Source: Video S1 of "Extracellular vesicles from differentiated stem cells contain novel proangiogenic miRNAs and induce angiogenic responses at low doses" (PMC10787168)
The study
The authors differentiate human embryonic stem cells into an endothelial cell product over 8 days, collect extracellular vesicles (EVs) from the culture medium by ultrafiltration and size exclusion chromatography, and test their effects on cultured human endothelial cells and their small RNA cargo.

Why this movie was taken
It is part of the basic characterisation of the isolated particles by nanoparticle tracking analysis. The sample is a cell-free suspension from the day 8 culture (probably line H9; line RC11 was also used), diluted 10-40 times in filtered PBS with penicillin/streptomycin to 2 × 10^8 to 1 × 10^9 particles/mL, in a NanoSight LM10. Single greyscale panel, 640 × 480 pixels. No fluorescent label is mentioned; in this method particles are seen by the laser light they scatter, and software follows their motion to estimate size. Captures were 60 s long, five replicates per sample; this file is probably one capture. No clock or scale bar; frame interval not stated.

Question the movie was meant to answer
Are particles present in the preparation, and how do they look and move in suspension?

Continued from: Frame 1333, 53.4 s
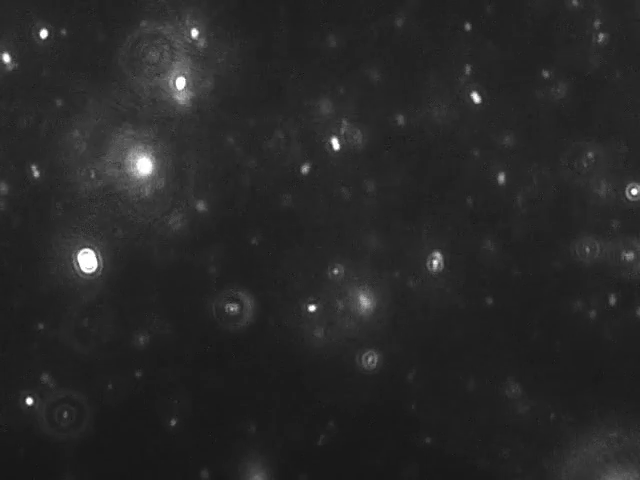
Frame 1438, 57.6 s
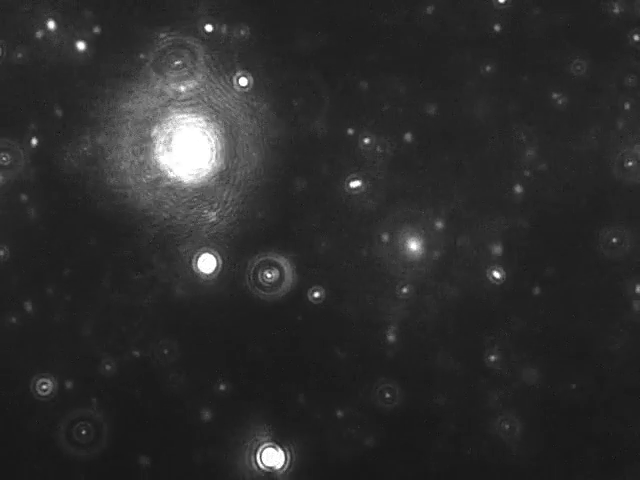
The suspension keeps drifting right, with one striking run. The brightest particle travels almost a fifth of the field, nearly four times the common drift, closing on the large ringed neighbour that covers only about a third as far; the lower scatterer of the large object also advances slowly. Such a run could be an unusually long series of Brownian steps in one direction, or faster flow met locally. Brownian motion also gives divergent vertical paths: a bright particle at upper right climbs to the top edge, while a central one sinks.

The lower scatterer stays lit but flickers, with its largest flares at 53.6 and 57.6 s. The upper one flashes repeatedly, near 54.4, 55.6, 56.0, 56.6 and 57.3 s, with straight fringes, so the two still reorient and scatter independently. The compact particle once under the glare moves clear of the upper scatterer's haze, arguing against sticking.

A strong, ringed scatterer rises through the bottom edge and remains bright. It emerges well to the left of the earlier flickering glow, which had slid rightward along that edge at about the speed of the common flow, so these are probably two different scatterers. The central particle looks rounder midway, then elongates near-horizontally, so a rotating doublet or motion blur remains possible.

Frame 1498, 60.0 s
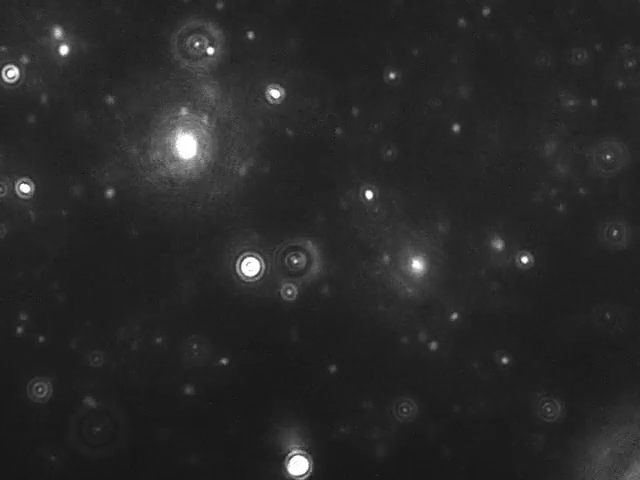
The suspension ends much as it began: dispersed particles diffuse within a slow rightward flow, and two more ringed ones enter from the left. The brightest particle rides rightward toward its large ringed neighbour, while a smaller particle moves leftward beneath them, so its Brownian steps outweigh the drift. Two particles right of centre nearly meet at 58.4 s, then part by about 59.6 s, so contact again does not become clumping.

The large object's upper scatterer flashes at 58.4, 59.3 and 59.9 s, with straight fringes. The lower shrinks to a core and flares many times almost in place, most strongly at 57.9 and 58.9 s, still fitting reorientation. The large ringed particle also nearly vanishes at 59.2 s and recovers.

The central particle looks elongated at 57.6 and 59.6 s, when the bottom scatterer also looks doubled, so motion or frame blending explains it better than my suggested doublet.

Mobile particles are clearly present, but scatter alone cannot identify them as vesicles, and rare large scatterers could bias counts.

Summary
The system is a cell-free suspension from medium of day 8 endothelial-differentiating stem cells. Living cells release vesicles, but in PBS the particles move only passively, by water collisions and bulk flow. At 0.0 s dozens of separate particles are present, differing greatly in scattering. Their paths diverge and reverse throughout, and among tracked particles the spread grows in proportion to time and equally along and across the flow, as expected for Brownian motion. A slow, fairly steady rightward flow lasts to 60.0 s, moving particles about 1% of the field width each second and bringing new ones in from the left. It is probably convective; laser heating drives such currents in similar instruments (PMC8478152). Particles blur or gain rings mostly by moving in depth, but several flicker within fractions of a second almost in place, more likely by turning.

A very strong scatterer glares at the left edge from 22.7 s and flashes there repeatedly from 23.9 s. A second enters below it after about 31 s. Both glint on separate schedules, blazing together at 44.4, 48.5 and 50.9 s among others, and move nearly independently, so they are probably two objects. Reorienting aggregates or debris explain them better than rupture. Many close encounters end in separation, and the ordinary particles remain dispersed at 60.0 s.

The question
The movie answers clearly that particles are present and mobile: the frames at 0.0, 34.0, 44.6 and 60.0 s all show many separate scatterers. They range from faint points to saturated or ringed spots, though rings mainly report focus. The notes from 0.0 to 15.2 s best show divergent Brownian paths plus drift. For the wider characterisation the answer is partial. Scatter alone cannot distinguish vesicles from other nanoparticles (PMC12281464), such as lipoproteins or protein aggregates, and without a scale I cannot read absolute size or concentration. Drift must be subtracted, and glare at 34.0 and 50.9 s could bias counts. One capture cannot show reproducibility.

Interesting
1. Rare, intensely glinting scatterers (22.7–60.0 s) could be vesicle aggregates, large cell fragments or contaminants. The two best followed diffuse roughly a third as fast as typical tracked particles, suggesting about threefold larger hydrodynamic diameters rather than the huge size their saturated blaze implies. I am fairly sure they are unusually strong, irregular scatterers, but unsure of their origin. Cryo-electron microscopy, membrane and protein dyes, detergent treatment, and unconditioned-medium and PBS controls would help separate these possibilities.

2. Ordinary particles repeatedly meet and part, as near 8.8 and 58.4 s. Surface charge or a protein and glycan coat might keep them from sticking. Confidence is moderate that stable clumping is uncommon here, but low for the mechanism, since projected overlap may not be contact. Measure zeta potential, and follow sizes over hours at different salt concentrations or after glycan digestion.

3. The large ringed particle flickers almost in place (42.4–44.4, 51.1, 59.2 s) with similar ring spacing, and a bright particle left of centre does so from 0.0 s. They may be non-spherical vesicles or small clusters reorienting. Confidence is low to moderate; depolarised scattering and cryo-electron microscopy could test shape.

